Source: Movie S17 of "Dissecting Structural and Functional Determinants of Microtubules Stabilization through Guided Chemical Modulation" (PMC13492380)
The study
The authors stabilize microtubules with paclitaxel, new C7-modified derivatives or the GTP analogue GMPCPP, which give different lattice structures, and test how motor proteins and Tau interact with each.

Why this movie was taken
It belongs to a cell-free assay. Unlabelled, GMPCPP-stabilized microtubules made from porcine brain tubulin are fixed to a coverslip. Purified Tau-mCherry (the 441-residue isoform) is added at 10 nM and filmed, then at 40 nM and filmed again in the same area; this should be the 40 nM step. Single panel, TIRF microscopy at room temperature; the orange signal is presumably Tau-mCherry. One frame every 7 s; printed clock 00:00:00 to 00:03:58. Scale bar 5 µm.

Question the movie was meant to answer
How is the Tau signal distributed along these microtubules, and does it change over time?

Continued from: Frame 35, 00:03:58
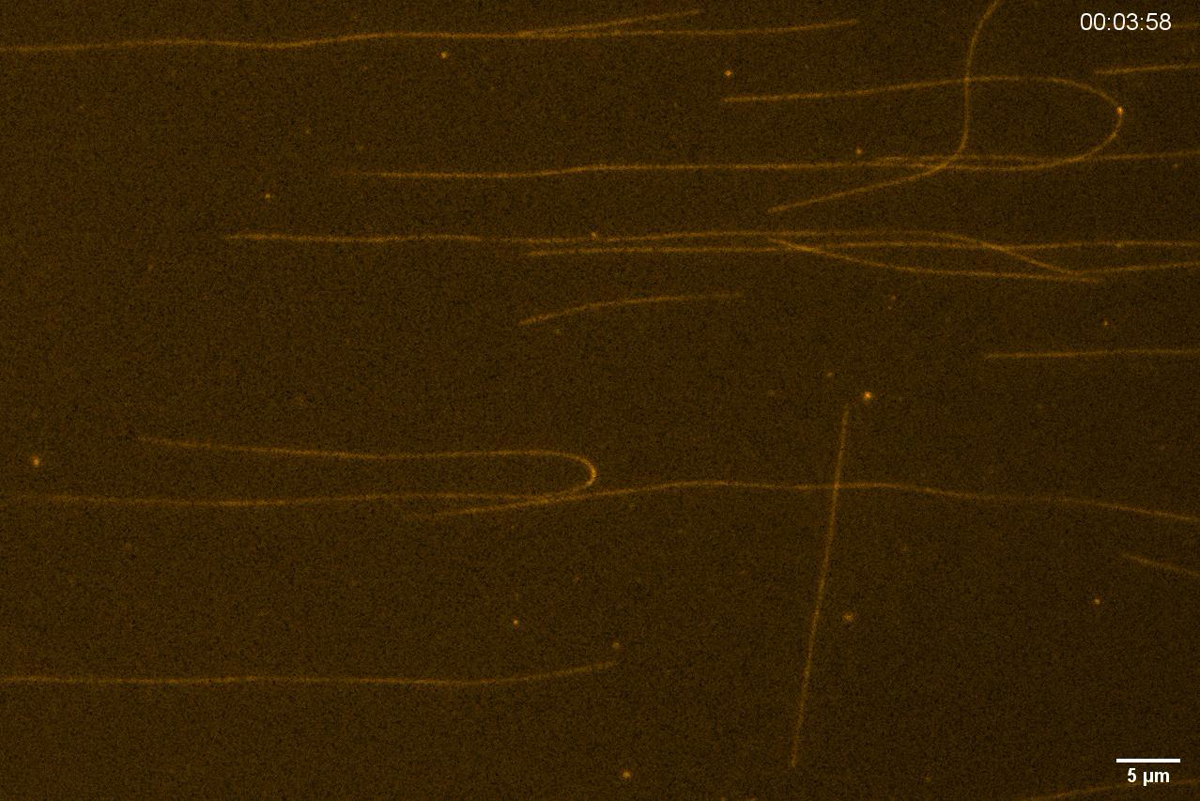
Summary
Tau-mCherry binds the outer surface of unlabelled GMPCPP-stabilized microtubules, so bound Tau alone reveals the filaments. At 00:00:00 Tau forms a thin, nearly continuous coat, denser in the tight hairpin bend; a companion movie shows the same filaments already coated, probably at 10 nM. At 00:00:14 contrast collapses while the background rises. By 00:00:21 focus has returned and the coat carries about twice its starting signal at similar sharpness. Fresh Tau probably entered around 00:00:14 and loaded within seconds, though the addition itself is not seen.

From 00:00:21 to 00:03:58 the coat stays level to within about 5% of its mean. No sharp-edged patch nucleates or spreads. Independent binding near balance is the simplest reading, because in other studies extended GMPCPP lattices resist the compaction that Tau envelopes need [PMC13619133]. Exchange and tubulin spacing were not measured. The hairpin's arc and the broader loop's dot flicker but persist. Free tips fade and return, probably by moving relative to the glass. A loose end or fragment at the lower right, clear by 00:00:42, comes and goes until it settles at 00:03:16. A branch in the uppermost pair swings toward its neighbour between 00:02:13 and 00:02:27.

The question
Tau is spread diffusely and almost evenly along these microtubules, up to their ends, with local exceptions at the hairpin bend and a few compact dots. Its coat doubles after the early disturbance (compare 00:00:00 with 00:00:28), then shows no sustained overall change (00:00:28, 00:01:52, 00:02:55 and 00:03:58). No envelope-like patch spreads along the straight lattice.

The movie answers the distribution and later stability clearly. The early gain is real, because the filaments are about equally sharp before and after and the hairpin bend gained only about 30%, which a uniform brightening cannot explain; its exact size is less certain. Glass-stuck dots do not fade over four minutes, so bleaching is unlikely to hide slow loading, but equilibrium is not proven and the dose is not printed. In the same study, the movie that file order assigns to paclitaxel-stabilized microtubules at 40 nM shows what cooperative binding looks like here: sharp-edged Tau patches many times denser than the faint coat between them, which nucleate, lengthen and merge. This contrast supports a role for the lattice, although it compares single fields.

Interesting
Tau at the hairpin is nearly five times denser than on straight filaments at 00:00:00 but about three times at 00:00:28. Favourable sites there probably fill at lower Tau concentration, through strain or lattice damage; a small envelope-like patch confined to the bend is also possible. In the paclitaxel movie one of the longest early patches also lies on a bend, a single example. Persistence is fairly certain, the cause is not. Titrating Tau on labelled microtubules bent to known curvature, with damage mapped separately, would test this.

Compact Tau dots persist on the broader loop and on straighter lattice without seeding patches. One reaches its peak at 00:03:51 and falls to less than half at 00:03:58. They may be small clusters, defects or Tau on adjacent glass; confidence is low. Faster imaging, bleaching recovery and a tubulin label would help separate these.

The branching filament in the uppermost pair stays bent away until 00:02:13, as it did throughout the companion movie, then straightens to about 1.4 µm from its neighbour by 00:02:27 and remains there. The fork itself does not advance, which argues against zippering by Tau and favours a bent filament released from a contact on the glass. The displacement is certain, its cause is not. Pairs filmed without Tau, or with Tau lacking its projection domain, would test it.

